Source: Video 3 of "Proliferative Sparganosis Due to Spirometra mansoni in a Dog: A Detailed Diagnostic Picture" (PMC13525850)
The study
The authors describe one young Blue Heeler dog from Melbourne, Australia, seen for a swollen abdomen, and document the case with ultrasound, CT, exploratory abdominal surgery, histology and DNA sequencing. Cystic structures found free in the abdominal cavity were identified as larvae (plerocercoids) of the tapeworm Spirometra mansoni.

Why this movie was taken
It accompanies the description of material collected at the exploratory surgery. It shows plerocercoid larvae outside the dog, suspended in saline, under a stereomicroscope at a stated 40x magnification. It is a single view. No stain, fluorescent marker or genetic label is mentioned, so colour and brightness do not report a molecular signal. No treatment other than the saline is stated for these specimens. The paper does not name the individual objects in the field. There is no printed clock or scale bar, and the frame interval and real duration are not given; about half of the 960 frames are duplicates.

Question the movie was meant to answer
What do the isolated larvae look like in saline, and do their shape or position change over time or stay the same?

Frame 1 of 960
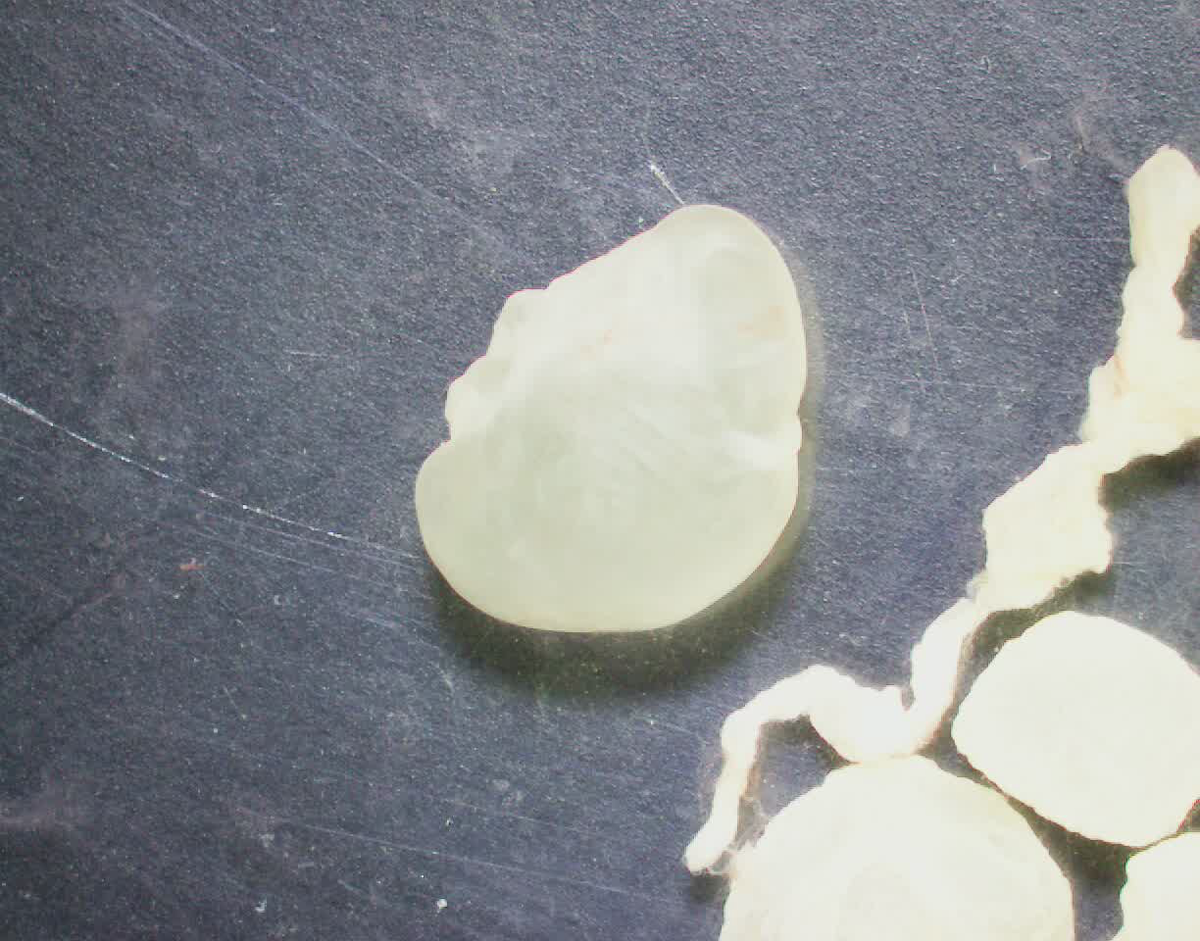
The parasites here are plerocercoids, the tissue-dwelling larvae of the tapeworm Spirometra mansoni, taken from a dog's abdominal cavity and now lying in saline. From other work, a plerocercoid has no gut: it absorbs nutrients through a living syncytial tegument, over muscle fibres and a loose parenchyma that acts as a deformable, fluid-rich skeleton. Contracting circular fibres lengthens and thins the body, while longitudinal fibres shorten and wrinkle it, which lets the larva migrate through host tissue. Dogs usually carry the adult worm in the intestine, so larvae free in the abdomen mean this dog was serving as a larval host.

The movie asks whether these bodies still change shape outside the host. The central one is a smooth, swollen, translucent sac, puckered along one flank and indented on the opposite side, with paler bands inside. Those puckers could be locally contracted body wall or passive folds in a slack one. Beside it lie a long, knotted, ribbon-like body, closer to the classic plerocercoid form, and denser rounded bodies; which are whole larvae, and which cyst or host tissue, is not established. The sac's smooth, unbroken outline suggests its surface is largely intact, but one frame cannot show whether it is alive.

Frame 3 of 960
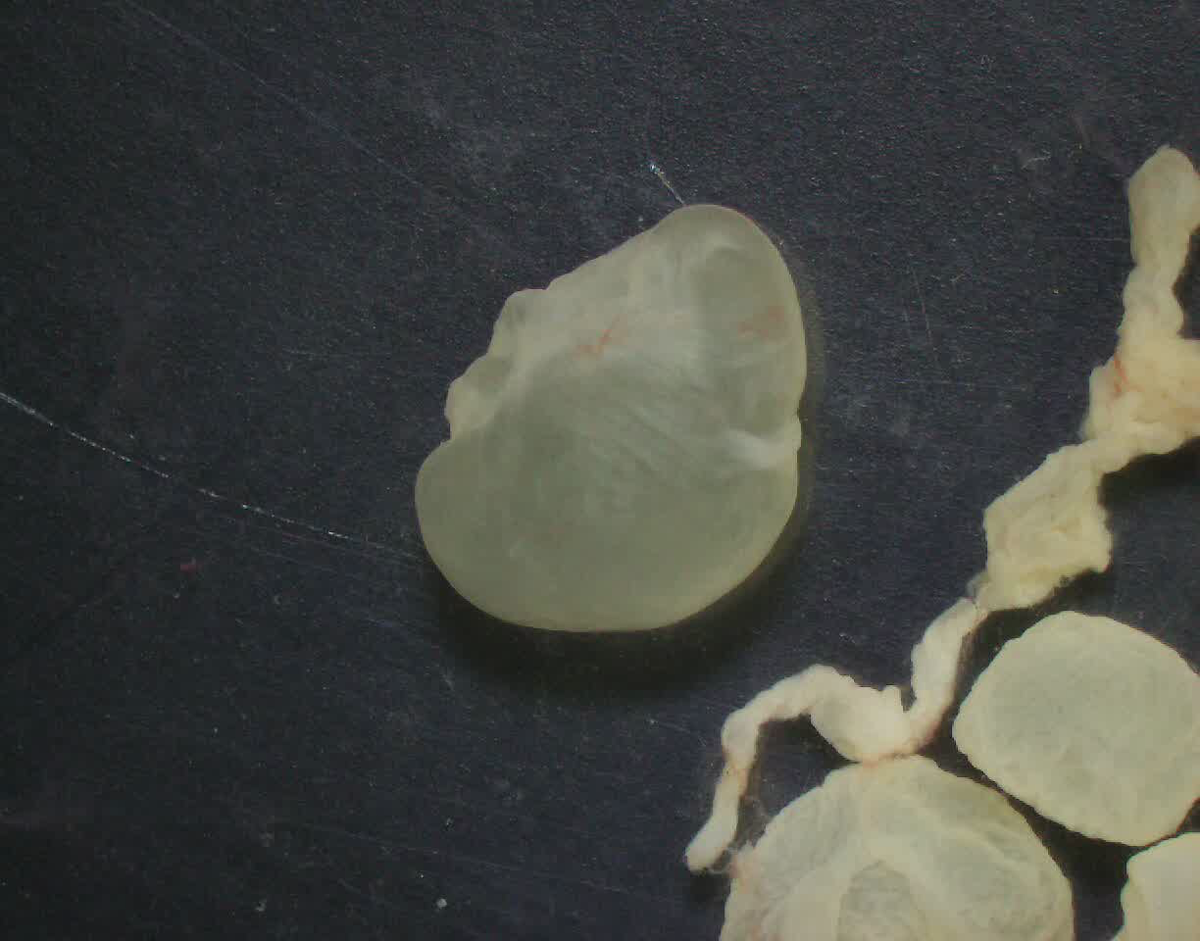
The sac has not moved or changed shape: its outline, flank puckers and opposite indentation all hold their positions over these two frames, too short a span to tell a resting larva from a dead one. With the camera exposure reduced, its structure is easier to read. The wall carries fine, roughly parallel striations, and a dense band runs inward from the indentation, so the indentation is probably a fold or thickened strip of wall. The striations could be muscle bundles, collagen fibres or simple creases.

Small blood-tinted streaks, one apparently branched, lie on or in the sac. Tapeworms have no blood vessels, so these are probably host blood or small host vessels, which would fit a host-derived capsule or adherent host tissue. Similar streaks, with frayed fibres, mark the knotted ribbon, which weakens my earlier likening of it to a classic plerocercoid; it could be host connective tissue, or a larva with host tissue attached.

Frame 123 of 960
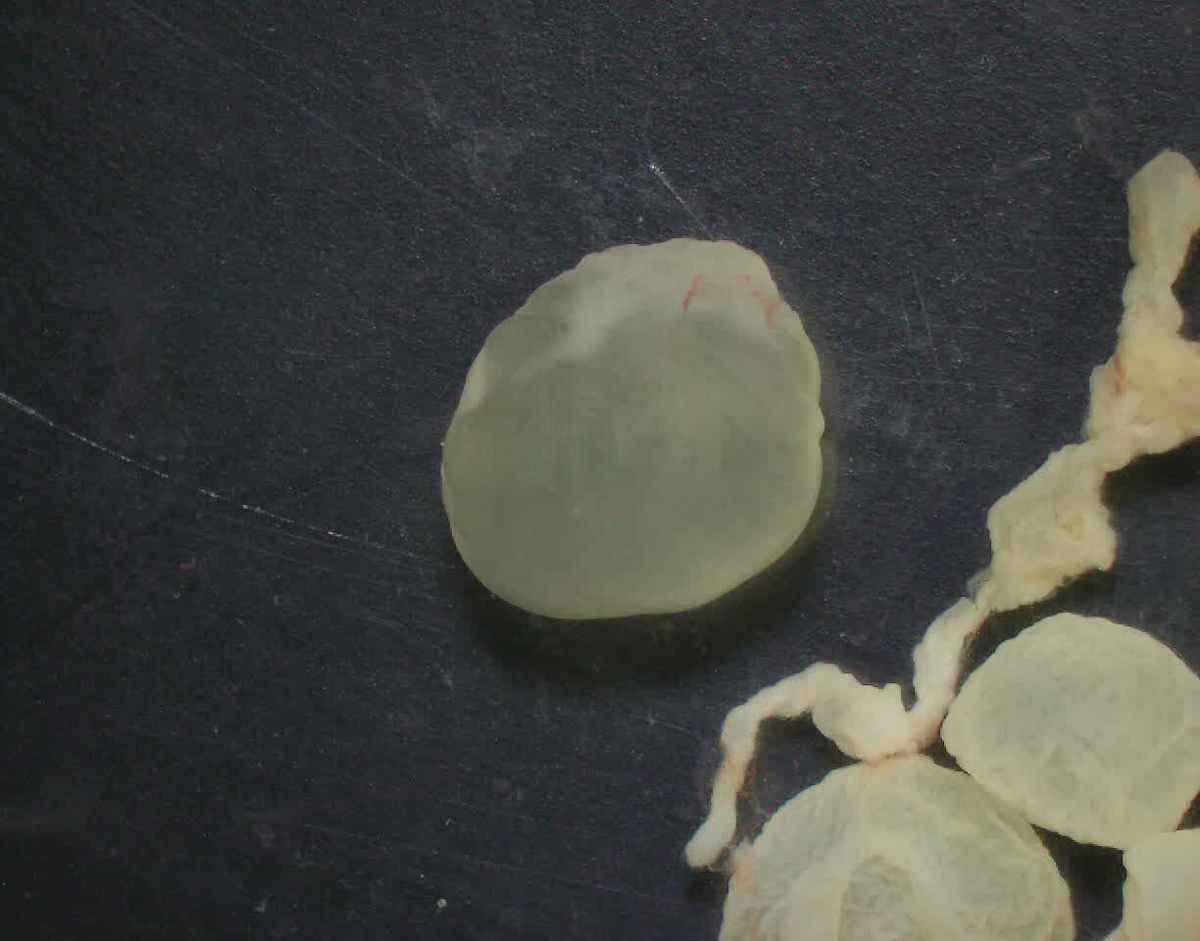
The sac is probably contracting part of its own wall and pushing fluid into the rest, as expected of a living larva with a muscular body over a deformable, fluid-rich interior. After holding still at first, its projecting lobe shortens and its margin crinkles. The flank puckers then flatten, the indentation opens, and the body becomes nearly round. The two blood-tinted streaks move toward the lobe's edge and their spacing halves, so the wall between them has shortened or is tilting out of view.

A passive roll could account for some of this, but not easily for the ordered wrinkling and smoothing; a saline current is unlikely because the knotted ribbon barely shifts. The sac's visible area also falls gradually by about 6%, so a little fluid may be leaving it, or it may be turning or thickening out of view. The neighbouring rounded body's end becomes more pointed for a while, and then the whole body slides toward the ribbon; it may be alive too, or simply moving passively.

This makes a purely host-derived capsule less likely than I suggested; the streaks could still be host vessels or blood on a thin covering that the larva deforms. The folds look largely reversible rather than fixed.

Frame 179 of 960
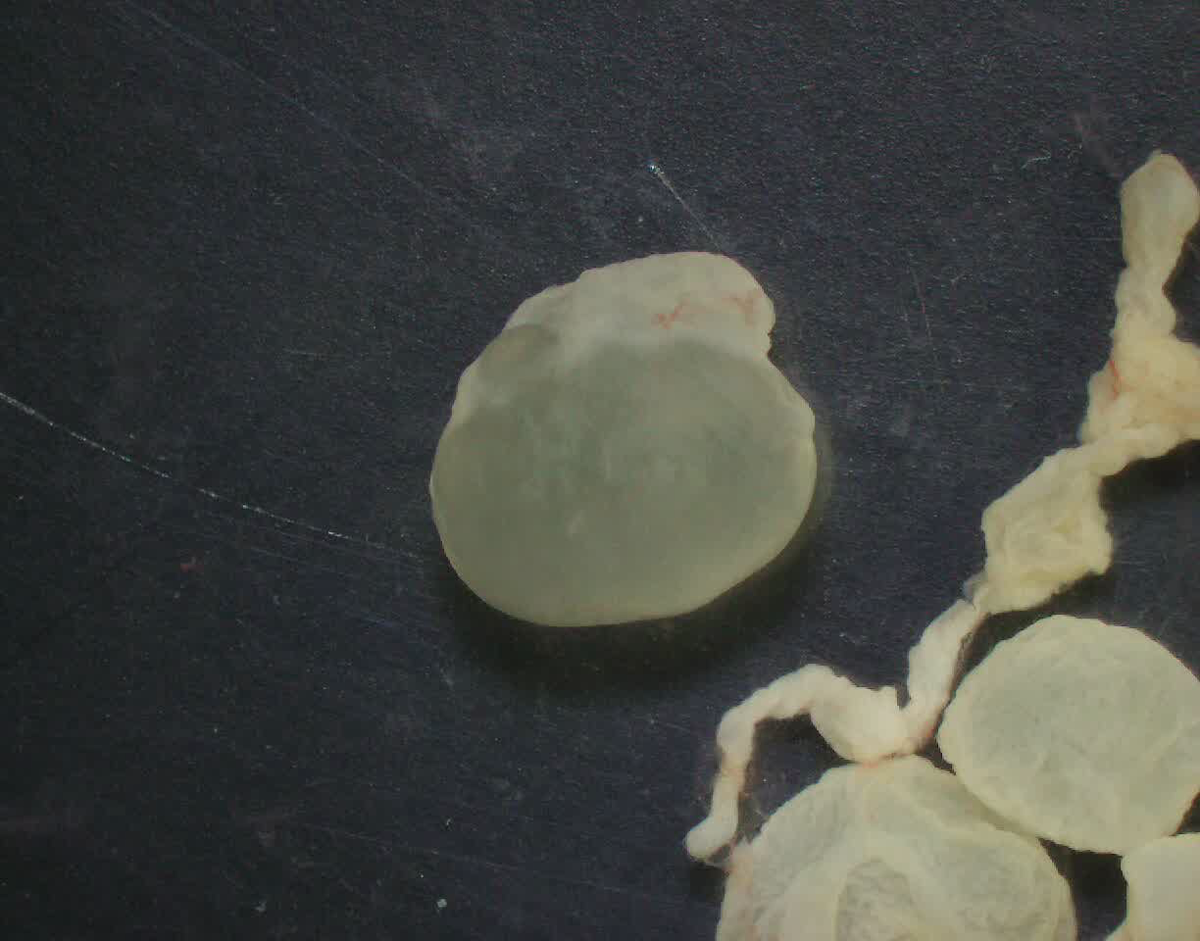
The sac is contracting again, now pinching the lobe off from the rest of the body, which supports a living larva with working wall muscle. From its nearly round state, it first indents on the flank farther from the blood-tinted streaks. A second indentation then forms beside the streaks and deepens into a sharp notch while the first largely smooths out. Meanwhile the pale, opaque wall of the lobe spreads toward the first indentation, narrowing the clear pocket there.

Contraction that shifts from one wall region to another would do this, probably with circular fibres narrowing the neck and the contracted wall thickening and turning opaque as fluid stays in the clear, distended part. A slow roll could add to the change. The ribbon's free upper end drifts slightly, so weak saline movement is possible, but drift alone would not move an indentation around the sac.

The streaks turn and move inward with the lobe, so they are attached to it. The neighbouring rounded body keeps sliding the same way until it lies against the ribbon and its larger neighbour. Its blunter end may therefore come from contact, and does not show a contraction being reversed.

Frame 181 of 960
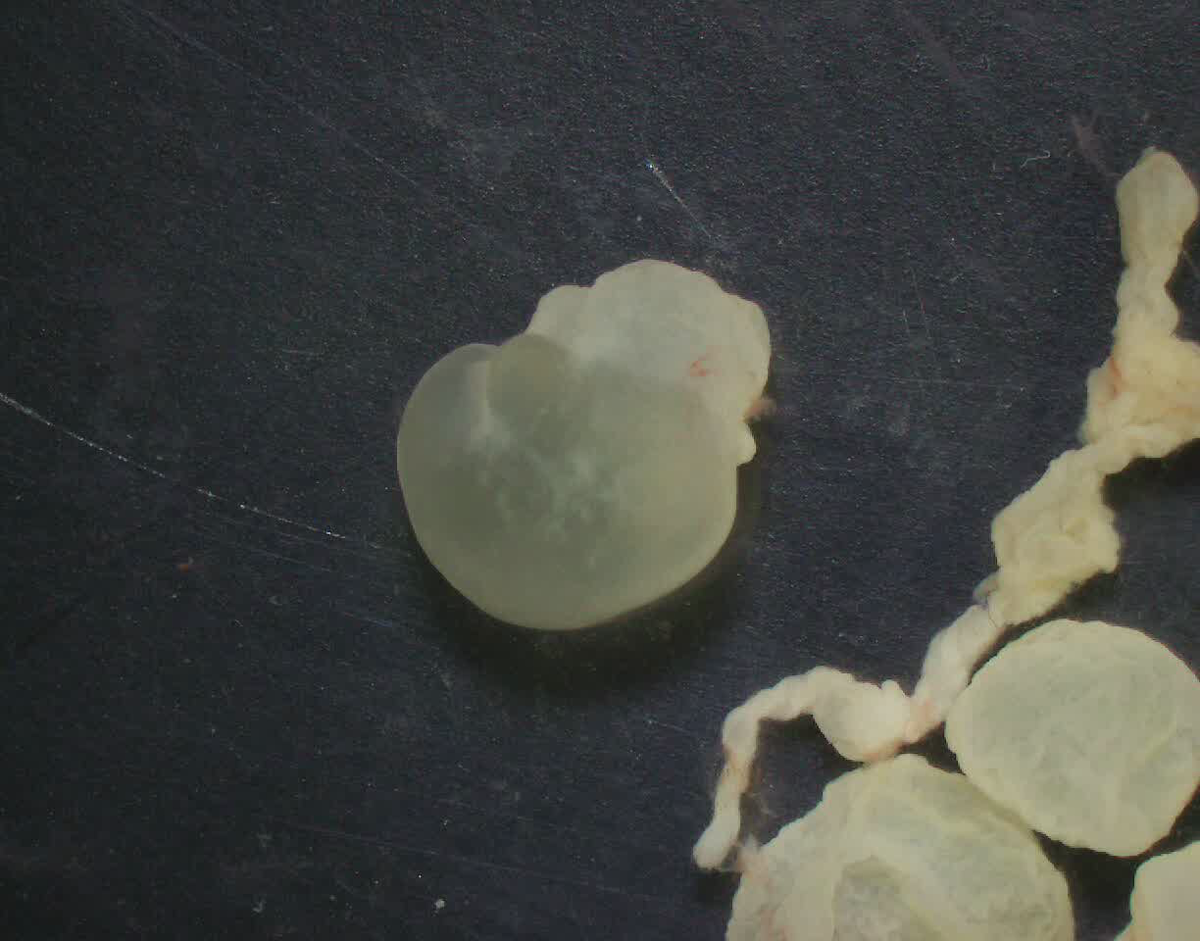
The sac has probably contracted further, this time folding its wall on the flank farther from the blood-tinted streaks, and nothing shows that it refilled. Its visible area is about a tenth smaller and its main body narrower. A deep cleft has reopened there around a small clear bulge, and the opposite notch has become a shallow step with a small knob. The whole change appears in one abrupt step, so footage is probably missing, and neither its speed nor the order of events can be read.

Pale strands now converge from the cleft into the interior; they may be infolded wall or contracted muscle and parenchyma. The lobe's margin is scalloped, as if its wall is bunched over trapped fluid.

Both streaks have shifted around the sac in the same direction, so it has also turned or rolled, which could account for part of the smaller outline; loss of fluid could account for the rest. A frayed tuft now projects from the surface beside the streaks, which favours adherent host tissue. The larger rounded neighbour's flank and folds also look different and the ribbon has shifted slightly, as expected if saline movement or contact continued through the missing time.

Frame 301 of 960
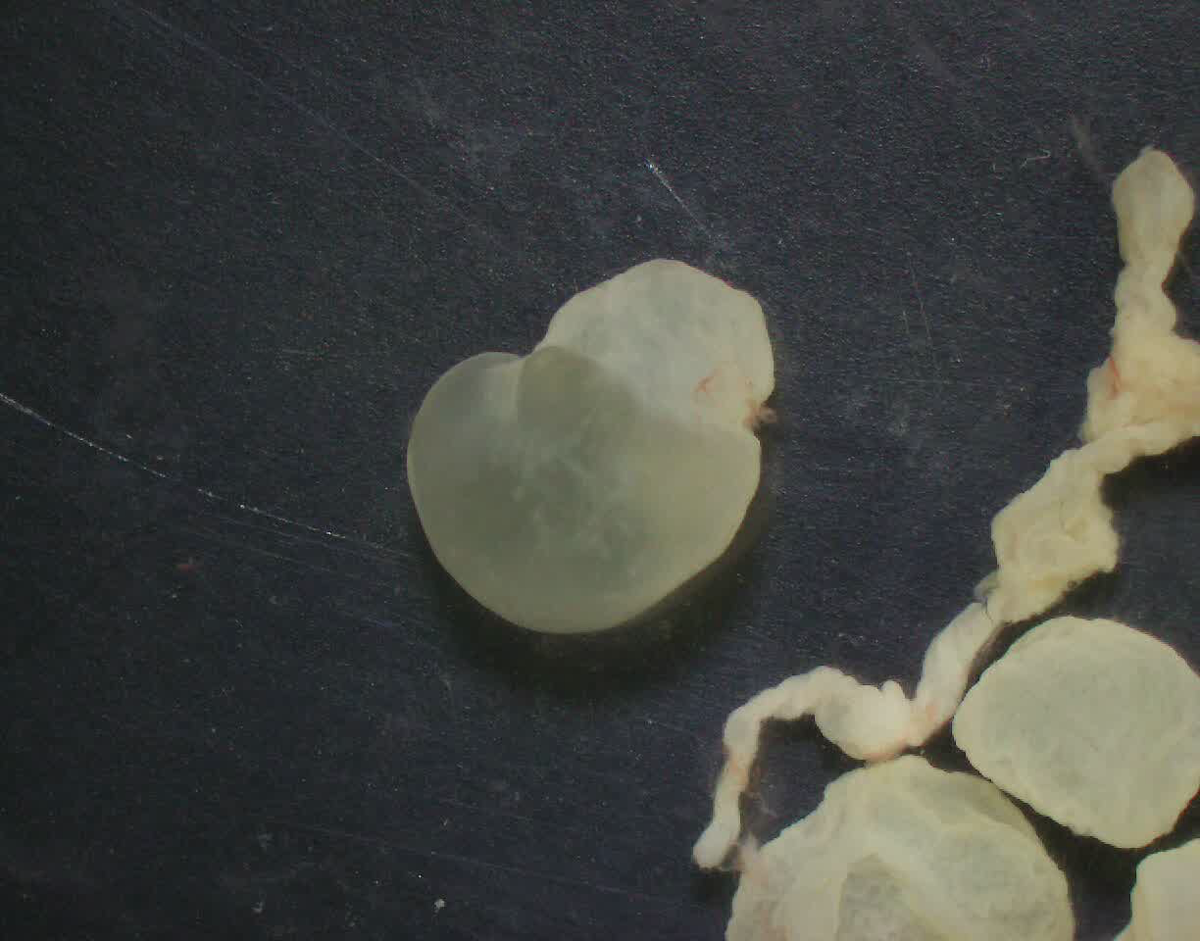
The sac is probably relaxing the bunched wall of its lobe and redistributing fluid, while the fold between lobe and main body persists. The lobe's scalloped margin smooths and its small side bulge disappears. Over the same early stretch, the knob beside the frayed tuft flattens into the main body, which fills out on that flank. Later change is slower: the clear bulge at the opposite cleft enlarges, and the pale internal strands spread and become fainter, as they would if infolded wall were being stretched or turned out of focus.

This gradual change fits slow muscle activity against a fluid-filled interior better than drift, because neighbouring parts of one body change differently. Slow unfolding of an elastic wall could also contribute. The streaks and tuft stay beside the notch, so there is little whole-body rolling now.

The adjacent rounded body becomes more angular and its larger neighbour's internal folds shift, so both may also be contracting, though tilting is possible. The ribbon barely changes.

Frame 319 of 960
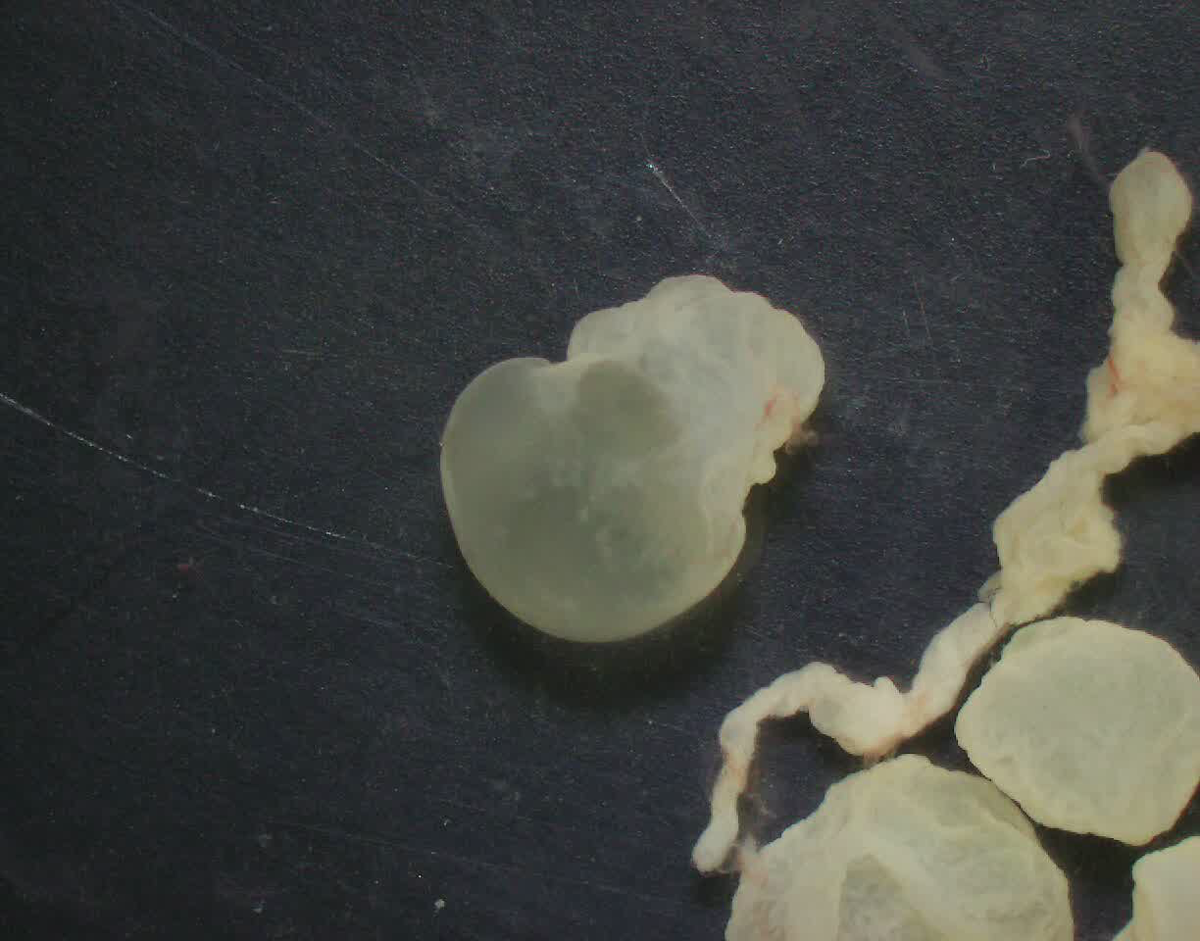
The sac is probably contracting again, and the contraction now extends from the lobe into the main body's flank. After barely changing at first, the lobe's smooth margin becomes scalloped and a small knob reappears beside the frayed tuft. Following another pause, the flank below the tuft buckles into several knobs and fine folds. The pale, opaque wall extends farther into the once-clear main body there, as expected if shortening muscle gathers and thickens it.

The main body narrows while the lobe reaches outward on the tuft side, so squeezed fluid may be passing into the lobe, although the sac also shifts or rolls that way. The streaks and tuft travel with the lobe, consistent with attachment to its wall.

The return of scalloping after smoothing strengthens the case for repeated muscle activity over passive collapse. Both changes appear as abrupt steps, probably with time missing, so they do not show contraction speed. The ribbon and rounded neighbours also shift slightly at the same two steps, which supports missing time and leaves weak saline movement possible, but they do not fold as the sac does.

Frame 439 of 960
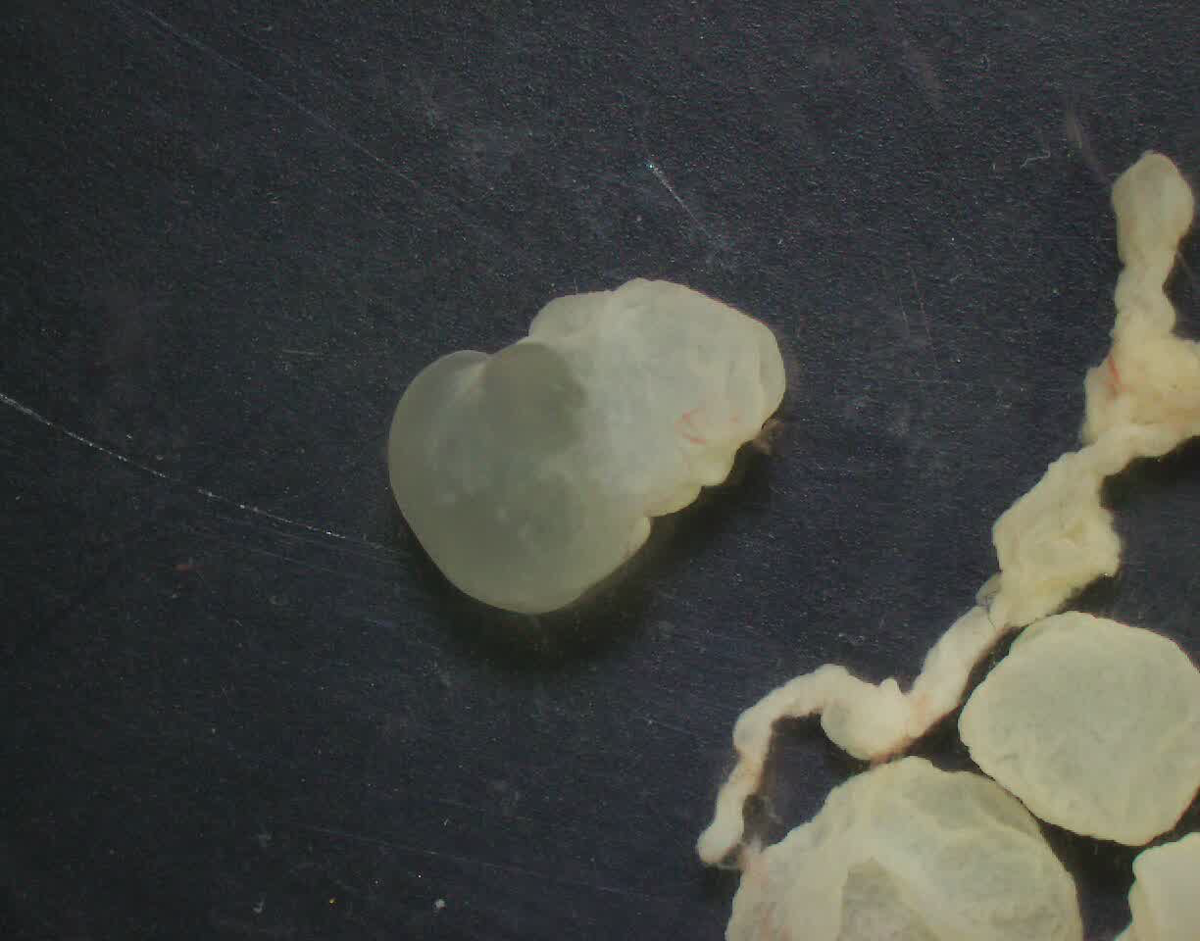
The sac is probably spreading its contraction along the tuft-side flank while the lobe relaxes, so the active region of wall has shifted again. After little change at first, this flank straightens, then gathers into a row of larger, rounded folds reaching toward the main body. Pale, opaque wall advances with them, and the clear main body narrows. Meanwhile the lobe's scalloped outer margin smooths and the lobe lengthens, as expected if fluid displaced from the main body distends it, although fluid flow itself is not visible. The sac's total visible area falls gradually by 9%, so transfer into the lobe is probably not the whole story; some fluid may be leaving, or the sac may be turning end-on.

The opposite cleft becomes shallower, then deepens again around its clear bulge, more evidence that these folds are reversible.

The streaks move inward from the edge while the tuft stays near it, so the flank is probably rolling into view, which may exaggerate the spread of opaque wall. The whole sac also shifts away from the ribbon. Its neighbours move much less, so its own contractions may be rolling it, but directed crawling is not shown.

